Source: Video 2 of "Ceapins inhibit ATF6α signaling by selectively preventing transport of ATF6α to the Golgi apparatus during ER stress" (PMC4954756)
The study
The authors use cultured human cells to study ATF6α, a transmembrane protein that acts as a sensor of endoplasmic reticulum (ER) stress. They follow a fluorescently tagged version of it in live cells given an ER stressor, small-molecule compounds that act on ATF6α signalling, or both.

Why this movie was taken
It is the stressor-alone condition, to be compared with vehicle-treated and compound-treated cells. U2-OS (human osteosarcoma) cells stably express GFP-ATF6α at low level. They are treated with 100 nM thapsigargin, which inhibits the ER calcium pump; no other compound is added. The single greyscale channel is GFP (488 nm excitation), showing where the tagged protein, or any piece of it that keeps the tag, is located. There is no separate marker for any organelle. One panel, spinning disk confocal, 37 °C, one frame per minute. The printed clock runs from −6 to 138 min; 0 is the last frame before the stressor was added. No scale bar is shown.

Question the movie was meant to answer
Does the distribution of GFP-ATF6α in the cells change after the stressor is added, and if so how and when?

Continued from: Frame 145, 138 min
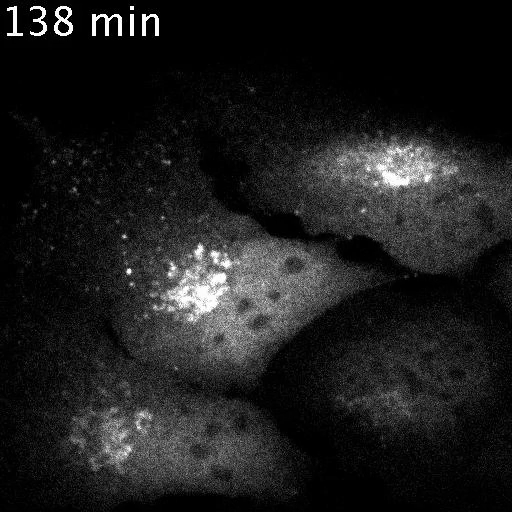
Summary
ATF6α waits in the ER membrane as a sensor of folding stress. From other work, activation sends it to the Golgi, where S1P and S2P release an N-terminal fragment that enters the nucleus and induces chaperone genes. Thapsigargin blocks the ER calcium pump, presumably crippling calcium-dependent chaperones; neither calcium nor folding was visible here.

Until about 9 min, GFP-ATF6α stayed in the ER and nuclear envelope. The central cell's juxtanuclear patch then tightened, to half its area by 15 min. By 22 min sensor was gathering beside the nucleus in three cells, and by 40 min all four had compact, probably Golgi, clusters while the surrounding reticulum faded. From about 50 min, haze rose in the brightest, upper and lower-left nuclei as rims disappeared, reaching nearly twice its starting level in the brightest and upper ones by the end. Some of this is probably imported fragment. The brightest and upper Golgi pools stayed strong to 138 min; the lower-left weakened, and the central one lost most of its gain between about 40 and 90 min. Signal losses at 14 and 101 min were imaging lapses.

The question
Yes, GFP-ATF6α redistributes after thapsigargin. The movie answers clearly for the first step: a reticular ER pattern at –6 min becomes compact juxtanuclear clusters, evident from about 22 min and present in all four cells at 40 min. The study's vehicle-treated cells keep a reticular pattern with envelope rims for the whole 138 min, so imaging alone doesn't explain this. The clusters' Golgi identity is very likely but unmarked.

It answers only partly for the second step. Hazy nuclei without rims fit cleaved fragment, and in this cell line stress does send GFP-ATF6α to the nucleus by five hours unless S1P is inhibited (PMC4954757). However, nuclei also fill with haze and lose their rims with thapsigargin plus Ceapin-A1, although Ceapins keep ATF6α from leaving the ER, and one vehicle nucleus brightens along with its ER. The haze here is also strongest beside the Golgi in the brightest cell. ER depletion, cell thickness or focus may therefore contribute, and cleavage isn't measured. Four cells can't show how typical the timing is.

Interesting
1. Mobile GFP-ATF6α puncta appear in the brightest cell's periphery from about 50 min and level off by about 90 min. They could be post-Golgi carriers or endolysosomes holding uncleaved sensor, or retrograde carriers. Their presence is fairly certain; their identity is not. Co-imaging LAMP1, Rab and COPI markers, with an S1P inhibitor, would test this.

2. Some Golgi pools loosen late: gaps widen between the brightest cell's lumps, and the lower-left cluster forms ring-like pieces by 138 min. Prolonged stress or disturbed Golgi calcium may swell or fragment the ribbon. I am moderately sure of the change, not its cause. An independent Golgi marker, also in vehicle-treated cells, and electron microscopy would help.

3. The central cell has a juxtanuclear patch before stress, responds first, and its Golgi pool then fades back to about its pre-drug contrast. Basal export, a small ER supply at low expression or faster cleavage could explain this. The fade is gradual and probable nucleoli stay distinct, so I am fairly sure of it, but it is one cell. Pre-drug Golgi co-labelling, z-stacks and many cells sorted by expression would test it.

